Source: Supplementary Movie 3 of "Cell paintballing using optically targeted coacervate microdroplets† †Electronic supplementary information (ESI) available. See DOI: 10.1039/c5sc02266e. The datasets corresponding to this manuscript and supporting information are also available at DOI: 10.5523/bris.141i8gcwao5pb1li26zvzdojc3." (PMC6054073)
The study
The authors make coacervate microdroplets, membrane-free droplets formed from ATP and the cationic polymer PDDA, load them with protein, DNA or dye, and use holographic optical tweezers to bring them to living adherent human mesenchymal stem cells (from patients' bone marrow). They ask how the droplets and cells interact.

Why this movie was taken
It tests the use of several independently controlled traps at once, with three microdroplets loaded with the dye Hoechst. Single bright-field panel, grey scale, 100x oil objective; no fluorescence is shown, so Hoechst is not reported here. Magenta circles are software overlays marking optical traps (1064 nm laser). A motorised xyz stage was used for manoeuvring, so the cell and background can shift in the field. Cells are in minimal HEPES/calcium chloride medium. Droplets are typically 2-3 µm across. Videos were captured at about 400 frames per second; playback speed, real duration and scale are not given.

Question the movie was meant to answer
What happens to the three microdroplets and the cell when several traps are used together?

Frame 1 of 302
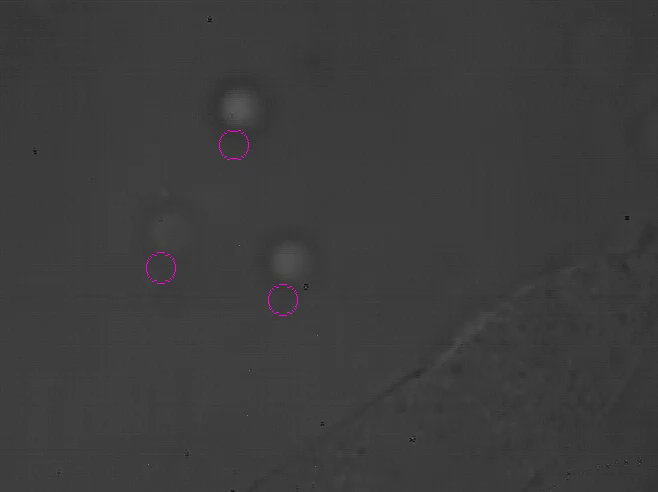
Three membrane-free droplets sit in the medium beside a spread human mesenchymal stem cell, separate from one another and not yet touching it. Each droplet is a liquid phase held together by attraction between negatively charged ATP and the polycation PDDA. It is richer in polymer than the medium and so probably refracts light more strongly, which lets a focused laser hold it. With no membrane, its interface is open: from other work, coacervates can fuse on contact, wet surfaces and exchange solutes. The cell's surface is a lipid bilayer with a negatively charged sugar coat, so exposed PDDA could promote adhesion. Uptake would then need membrane wrapping or endocytosis, neither of which is evident here.

The cell is flattened, with a smooth, continuous margin and fine granules in its cytoplasm, as expected of an adherent cell, and shows no blebs or rounding. The droplets are blurred and one is much fainter, so they probably lie at different heights, away from the focal plane of the cell edge. All three are displaced from their trap markers by nearly the same distance and direction, which suggests an overlay offset or shared drag rather than three independent escapes. The test is whether the traps can move them separately, and whether they reach the cell, stick or merge.

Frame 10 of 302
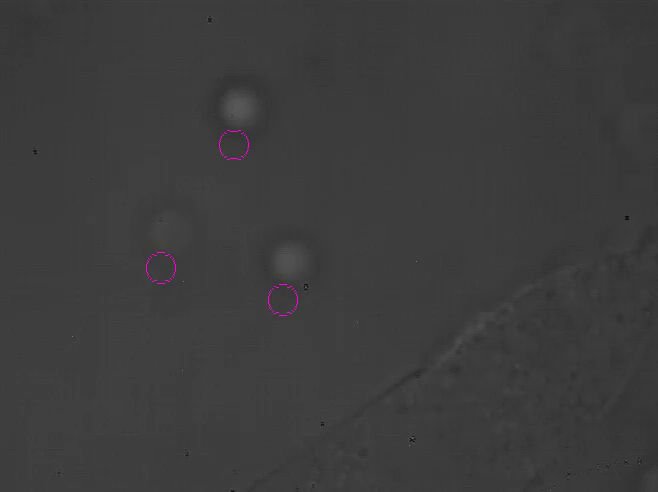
The three droplets stay where they were, apart from one another and from the cell, which is what stably trapped liquid droplets should do. Each keeps the same displacement from its trap marker while the cell margin and granules also hold still. The stage is therefore not dragging the medium past them, so a fixed overlay offset now explains the displacement better than shared drag.

A very faint, blurred body near the far side of the field, above the cell, seems to creep toward the droplets; it is probably an untrapped droplet or other particle drifting well out of focus. If so, free objects can move here while the three droplets do not, which fits optical confinement, although the interval is too short to exclude slow diffusion. Independent control is still untested because no trap has moved. The mesenchymal stem cell shows no retraction, blebbing or protrusion toward the droplets.

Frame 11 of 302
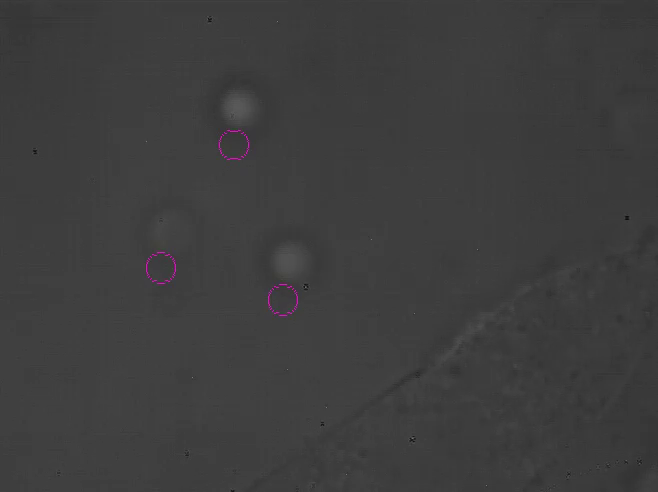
The system did not visibly change: the three droplets keep their spacing from one another and from the mesenchymal stem cell, and the cell's margin and granules hold still. One frame is too short to say much about trap stiffness, but none of the droplets is fusing, spreading or being pulled toward the cell. At this separation that is expected, because charge attraction between PDDA and the cell's sugar coat is screened by salt within nanometres and could act only at near contact.

The weakest droplet is still barely distinguishable from the medium, which fits a different height or a lower refractive contrast; these frames cannot separate the two. The faint body above the cell shows no clear displacement within this single frame, which is too short to add to or weaken the drift seen before it. The traps have not moved, so independent control is still untested.

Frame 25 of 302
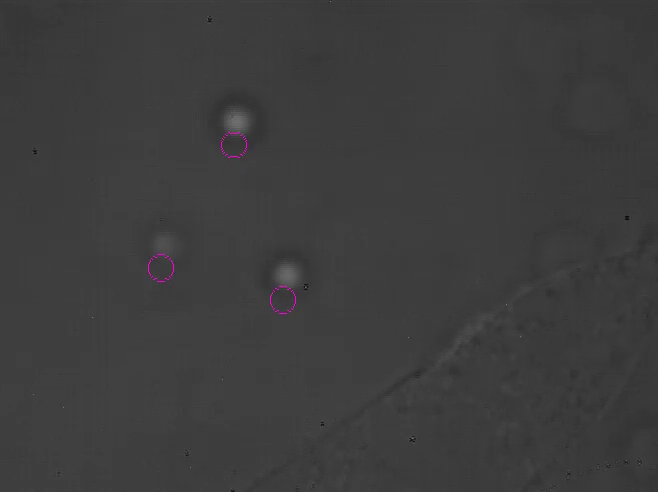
All three droplets are carried together toward the focal plane: after staying put for most of the interval, they abruptly become smaller, sharper and brighter, and shift by nearly the same amount toward their markers. The markers begin shrinking just before this, so marker size probably encodes trap height and the droplets are following an axial command. The cell edge keeps its focus, which argues against refocusing. Fusion or dissolution would not produce three matched changes.

The droplet-to-marker offset is therefore not fixed, as I suggested earlier; it depends on height, probably because the trapping beam is slightly tilted. The faintest droplet gains contrast too, so height explains at least part of its weakness. This shows coordinated control, not yet independent control.

The faint body above the cell does drift steadily toward the droplets, and another appears near the cell margin; both are probably untrapped droplets in weak flow. The cell remains spread, untouched and without visible response.

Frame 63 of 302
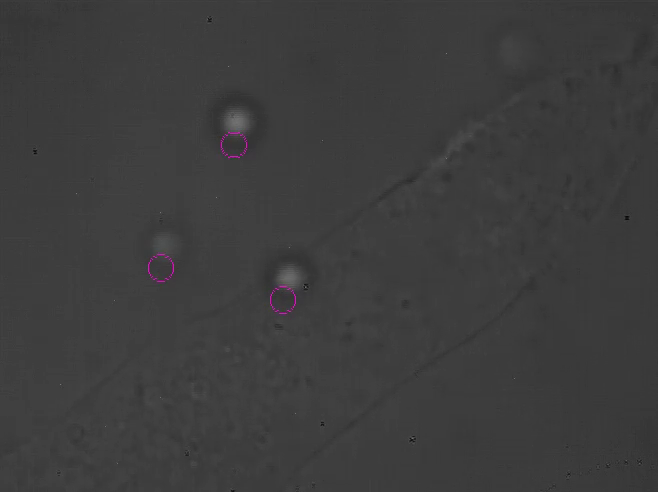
The cell is carried to the droplets, not the droplets to the cell. Its margin and granules jump together, hold, then advance again, a rigid shift that marks stage movement and not crawling. All three droplets stay with their stationary traps while an untrapped body near the margin travels with the cell and keeps its own slow drift. This is the clearest evidence so far that the traps hold the droplets against moving medium. The traps have not moved relative to one another, so independent control is still untested.

The nearest droplet now overlaps the cell just inside its margin. In the last step it alone shifts slightly toward the cell interior; drag along the cell's travel would push it the other way. Adhesive contact is possible, but so is the cell bending the trapping light, and overlap alone proves neither contact nor uptake. The free body sharpens while parts of the margin fade, suggesting a small height change of the stage. The cell shows its elongated, spindle-like body, without blebbing or retraction.

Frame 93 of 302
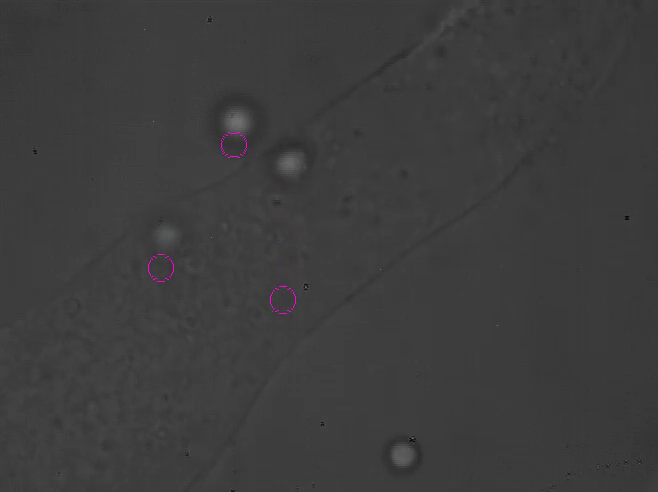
The nearest droplet is pulled out of its trap and carried off by the cell, the best evidence so far that it has adhered. It starts to yield within two frames of the inward shift, at first covering about 70% of the cell's travel, still partly held, then matching the cell step for step from about frame 71 and leaving its marker empty. Untrapped bodies drift sideways relative to the cell; this droplet does not, so loose transport in the medium is less likely. The droplet beyond the margin stays trapped, so stage drag alone did not empty the trap, though the cell may have weakened it by distorting the beam.

PDDA exposed at the membrane-free interface probably binds the negatively charged sugar coat. The droplet stays round, without visible spreading or engulfment, so surface attachment suffices. The inward shift came just before the yielding and the droplet stayed brighter afterwards, so it may mark the droplet settling onto the membrane.

The faintest droplet, now over the cell, begins to leave its trap as well. It sharpens and shifts very slightly inward from about frame 87, then over the last three frames moves with the cell at about four-fifths of its pace, so the same sequence of settling and capture is probably starting. The cell margin shows no local response.

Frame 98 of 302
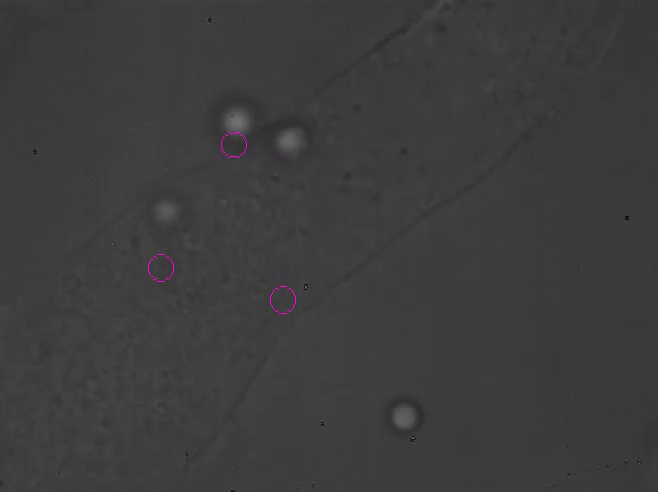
The cell now carries off the second droplet. The faintest one, which had begun to yield, is clear of its trap and keeps pace with the cell's granules at every step, so its capture is supported. The first captured droplet travels by the same amount and shows no slip. The third, just outside the advancing margin, stays in its stationary trap, so the traps have not all been switched off.

An untrapped droplet beyond the opposite margin moves the same way but clearly outruns the cell, as expected if the medium flows relative to the stage. The two captured droplets do not share that drift, probably because PDDA bridges them to the cell's negatively charged sugar coat. Slow flow close to the membrane could mimic attachment, however, so a pull from a trap would be the stronger test.

Neither droplet visibly spreads, fuses or is engulfed, and the cell passively follows the stage without blebbing or retraction.

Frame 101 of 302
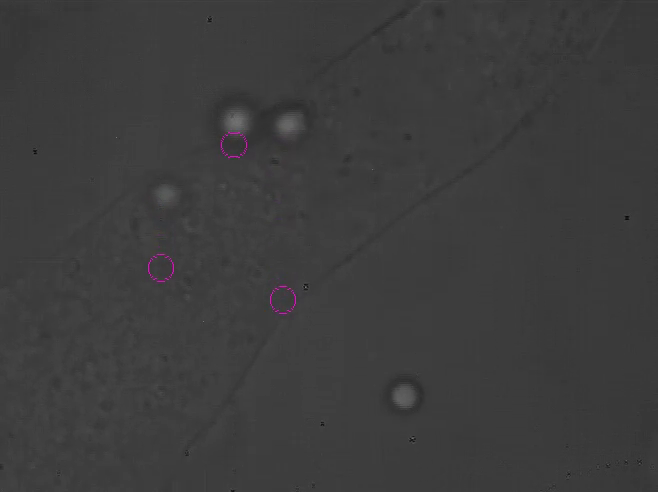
The cell keeps carrying the two captured droplets while the stage delivers its margin to the third. Both droplets advance in even steps with nearby granules, with no measurable slip and no return toward their empty traps, as expected if PDDA at their open interfaces grips the cell's sugar coat. The untrapped droplet beyond the opposite margin again moves farther than the cell, so the captured pair is still not simply following the bulk medium. Their distance from the traps is now probably beyond optical reach, so this steady ride no longer tests bond strength.

The third droplet remains in its stationary trap, although the faint leading margin now appears to lie at or under its near edge. Overlap alone therefore does not dislodge it; it may sit above the membrane or not yet have stuck. The first captured droplet draws almost level with it, but a gap remains and they do not fuse. The cell shows no local ruffling, blebbing or retraction.

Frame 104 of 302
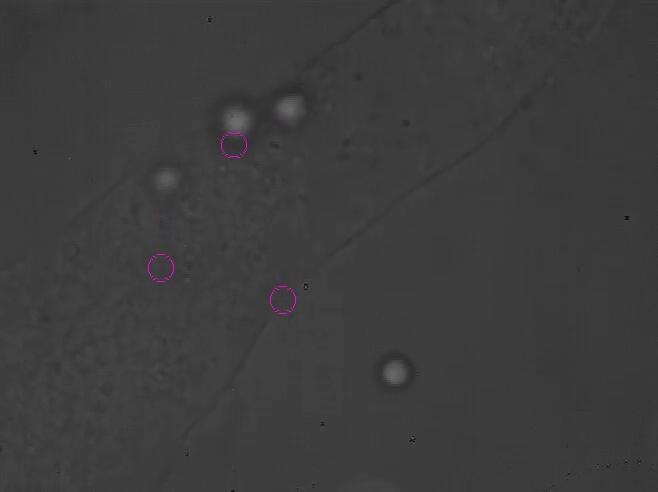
The third droplet holds in its trap even as the stage carries the cell farther beneath it. The mesenchymal stem cell's leading margin, which had only reached the droplet's near edge, now appears to run roughly under its middle, yet the droplet makes no lasting shift. It therefore probably still sits above the membrane, or any contact is weaker than the trap. PDDA attraction to the sugar coat needs near-touching surfaces, so a small height gap would explain this.

The two captured droplets again advance in even steps with the granules, while the untrapped droplet goes farther and also drifts sideways. That continues to favour attachment over bulk flow. The first captured droplet passes the third across a clear gap, so their fusion remains untested.

That first droplet looks slightly angular beside the rounder trapped one, so I would soften my earlier "round": slight wetting is possible, but blur or refraction at the cell margin could produce the same outline. The cell shows no local response.

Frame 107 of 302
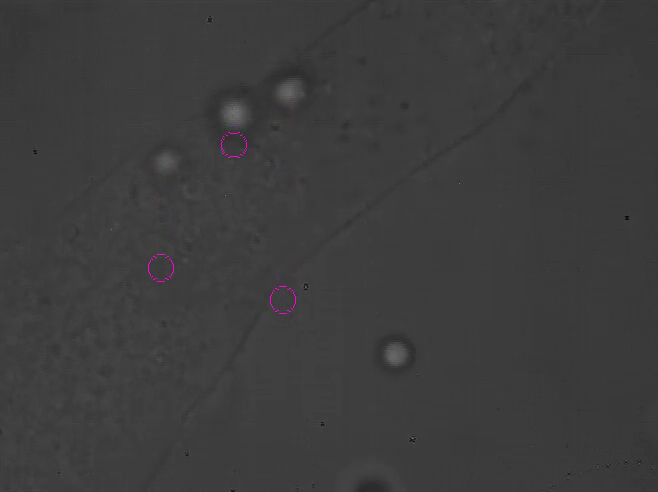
The third droplet begins to yield to the moving cell. At first it holds against its trap while the stage carries the cell beneath it, then in the last two steps it shifts the same way, covering under half the cell's total travel. The first droplet also lagged like this before capture, so PDDA at its interface has probably started to grip the negatively charged sugar coat while the laser still pulls back. Drag from medium moving near the membrane, or beam distortion by the cell margin now beneath it, could do the same; whether it later matches the granules will decide.

The two captured droplets keep close pace with the granules, but so does the untrapped droplet beyond the opposite margin, so over this interval its motion no longer helps distinguish attachment from bulk flow.

The gap between the first and third droplets widens without fusion. The first still looks slightly angular without spreading further, and the cell shows no ruffling, blebbing or retraction.

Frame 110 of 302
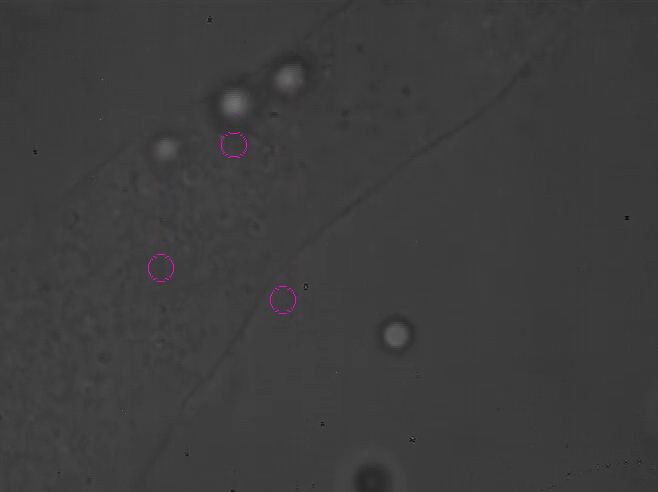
The third droplet is being drawn out of its trap by the mesenchymal stem cell, and its lag is shrinking. Its steps lengthen until the last nearly matches the cell's granules; overall it covers nearly three-quarters of their travel, up from under half. This is expected as displacement weakens the optical pull while PDDA at the open interface probably grips the cell's sugar coat. It sits farther from its stationary marker, with no return toward it. One nearly matched step does not yet establish firm attachment, since rolling or sliding at the membrane, or a gradually failing trap, could look the same.

The two captured droplets stay close to the granules' pace, while the untrapped droplet beyond the opposite margin outruns the cell again, mostly in the last step. That renews the evidence that the captured pair does not simply follow the bulk medium.

The first and third droplets separate slightly further without fusing, and the cell shows no local response.

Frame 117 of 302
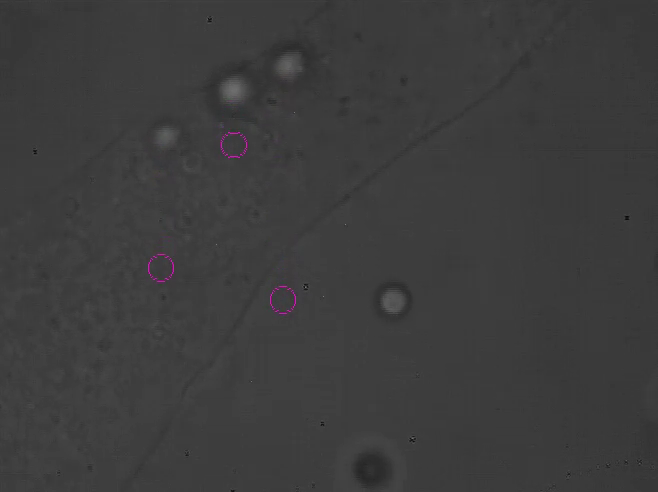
The mesenchymal stem cell now carries all three droplets. The third, which was still slipping, has caught up with the granules' pace: both advance, stop together while the stage pauses, then move on by the same amount. During the pause it sits well off its stationary marker and does not spring back, so whatever holds it to the cell now outweighs the trap. The spacing between the first and third droplets, which had been widening, is now constant.

The pause is also the best control so far for flow. The untrapped droplet beyond the opposite margin keeps drifting while the cell and its three passengers stand still, and it travels more than twice as far overall. Adhesion, probably PDDA bridging to the negatively charged sugar coat, therefore fits better than bulk transport. A second, blurred body outside the cell also roughly keeps the cell's pace, perhaps settled on the dish, so still fluid near a surface remains a possible mimic.

The droplets neither fuse nor visibly sink into the cell, whose margin shows no ruffling or blebbing.

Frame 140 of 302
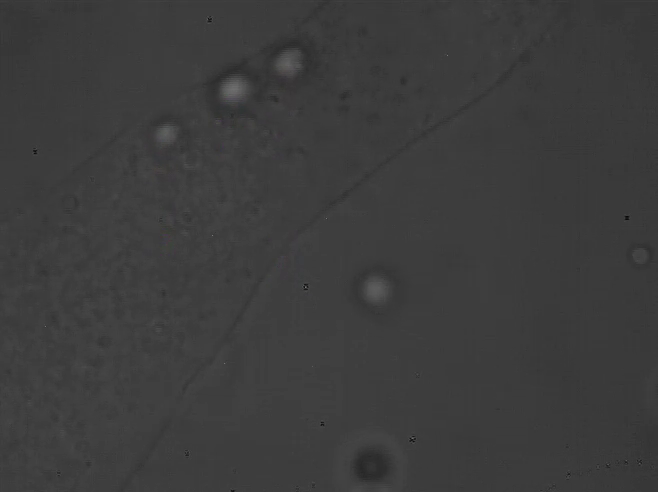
All three droplets stay on the mesenchymal stem cell after their trap markers vanish, as expected if adhesion no longer depends on the lasers. The markers disappear together about midway through the interval, so the traps were probably switched off, though only the overlay may have been removed. The droplets neither recoil nor separate. Since they already sat well away from their markers, this is not a new test of bond strength.

The medium gives better evidence. After a slight early shift, the stage is essentially still, yet the untrapped droplet first drifts away from the cell, then turns back toward it and blurs as it changes height. The three passengers hold their places beside the granules throughout, which fits PDDA bridging to the sugar coat, although sheltered fluid near the membrane is still possible.

The first droplet remains slightly angular, without progressive spreading, fusion or visible engulfment. The cell shows no blebbing or retraction. Independent steering has still not been shown.

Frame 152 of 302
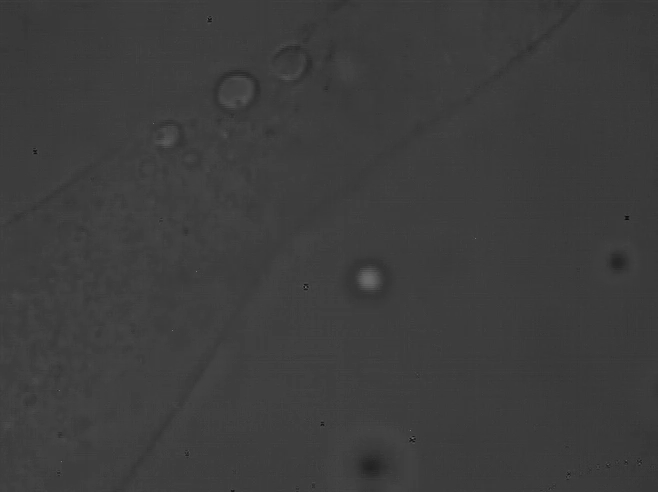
The three droplets stay in place on the mesenchymal stem cell while the focus moves to show them better. Their bright centres become thin-rimmed discs in one short burst, then change more slowly. The cell margins, granules and free bodies change contrast at the same time, so this is refocusing, not dissolution, sinking or uptake.

Near focus, the droplets are separate, compact bodies. The two larger ones are slightly oval, about 1.2 times as long as wide, so part of the angular look described earlier may be real deformation, with the rest due to blur. Surface tension apparently still keeps the liquid coacervate compact despite its probable PDDA contact with the sugar coat. The small dark marks in two droplets could be cell granules seen through them or inclusions. A side view would be needed to rule out a flattened base or partial wrapping.

The nearest free droplet drifts slowly toward the cell, and a smaller body farther out approaches faster, while the three passengers barely move. That again favours attachment, though the dark body farther below also holds still, perhaps settled on the dish. The cell shows no blebbing or retraction.

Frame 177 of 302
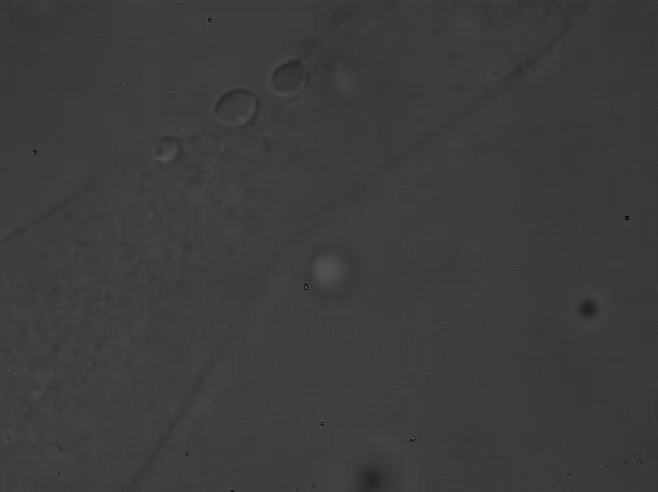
The two larger droplets deform further on the mesenchymal stem cell, which strengthens the case for wetting. From slightly oval they have become clearer ovals stretched roughly along the cell margin: the one at the end of the row goes from about 1.2 to 1.3 times as long as wide and tapers to a point where the margin meets it, while the middle one lengthens only a little. The taper appears early and persists. A membrane-free liquid should deform as PDDA adhesion to the sugar coat competes with surface tension; in other work PDDA/ATP droplets on oppositely charged liposomes took every wetting state from adhesion to engulfment (PMC9354246). Rim contrast also changes, however, so a lower focal plane may be revealing a non-circular contact region that was already there.

Attachment holds: after a slow creep, the cell and all three droplets jump together in the last step. The dark body thought settled moves similarly, confirming stage movement, while the free droplets take different paths. The droplets do not fuse with one another, engulfment is not evident, and the cell shows no blebbing or retraction.

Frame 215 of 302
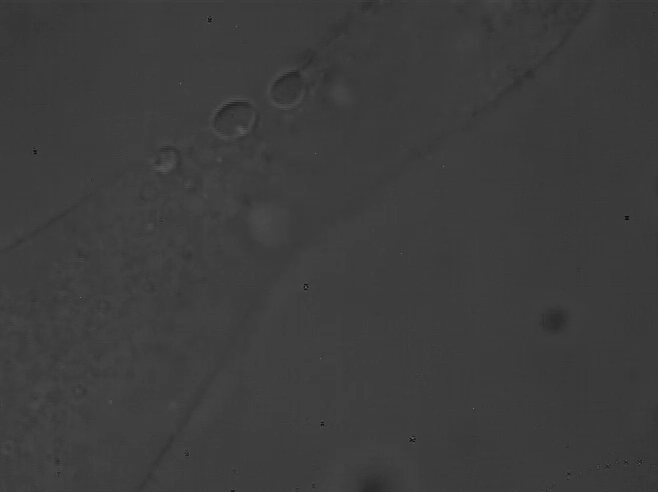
The three droplets have probably settled into a stable contact with the mesenchymal stem cell. The stage moves the cell in two short steps early in the interval, and all three ride along with the granules and keep their spacing. The two larger droplets then hold their oval shapes, and the end one keeps its taper where it meets the margin. Little further lengthening shows here, which fits a liquid near a balance between surface tension and adhesion, probably by PDDA to the sugar coat, rather than rapid spreading or engulfment. Contact angle and wrapping cannot be judged from above.

The nearest untrapped droplet drifts across the opposite margin and over the cell without stopping. It also enlarges and fades as it moves further from focus, so it is probably passing well above the membrane. Overlap with the cell therefore does not by itself mean capture, as expected if binding needs near contact. Its different height makes it a weak control for flow beside the attached droplets.

The cell shows no fusion of its passengers, blebbing or retraction.

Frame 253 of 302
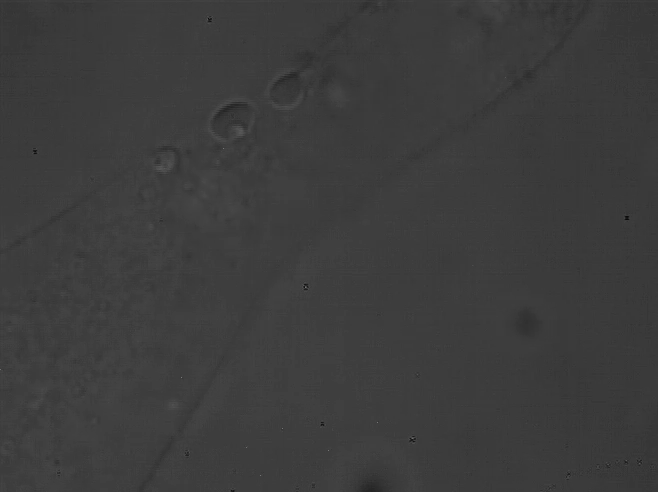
The three droplets remain attached to the mesenchymal stem cell, but the middle one has not stopped changing shape. It lengthens slowly along the margin, from about 1.25 to 1.35 times as long as wide, while the end droplet keeps its oval outline and taper. A slow change after the earlier hold suggests that adhesion, probably through PDDA on the sugar coat, or a change inside the droplet is still reshaping the liquid; there is no sudden spreading or wrapping. Their places beside the margin and their spacing barely change.

The bright spot in the middle droplet grows slightly and stands out more. The smallest droplet and the cell's granules also gain a little contrast, so a small focus drift may contribute, and a fluid pocket forming in the droplet is possible but not yet separable from it.

The untrapped droplet over the cell drifts on toward the row and broadens until it can no longer be distinguished. It is probably still rising out of focus; loss of contrast alone does not show dissolution or uptake. The small body beyond the opposite margin approaches unevenly, wandering sideways, as expected of weak flow plus Brownian motion. Fusion between droplets, engulfment and blebbing remain absent.

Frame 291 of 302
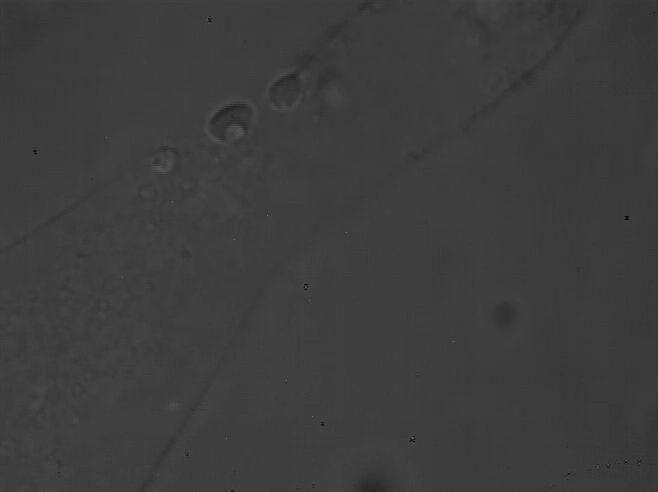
A rounded bright pocket grows inside the middle droplet while all three droplets stay anchored to the mesenchymal stem cell. Its area increases by about three-quarters over the interval and it gains its own rounded edge, so the darker liquid around it is reduced to a thick crescent. The cell's granules and the smallest droplet keep nearly the same contrast, so focus drift alone is a poor explanation. The likeliest reading is a dilute, water-rich vacuole opening in the coacervate, perhaps as ATP, PDDA or salt redistributes after contact; in other work coacervate droplets driven out of equilibrium form vacuoles repeatedly (PMC4756681). A cell vesicle swelling or moving beneath the droplet is not excluded, and neither would show uptake.

The middle droplet also has a flatter side and stays elongated, and the end droplet looks more angular near its inner edge.

The nearest clearly visible free body still moves through the medium. It creeps toward the cell, darkens and sharpens midway, then blurs again, probably rising and falling by Brownian motion or weak flow. The attached droplets make no comparable excursion, as expected if PDDA holds them to the sugar coat. They have not fused with one another, and the cell does not bleb or retract.

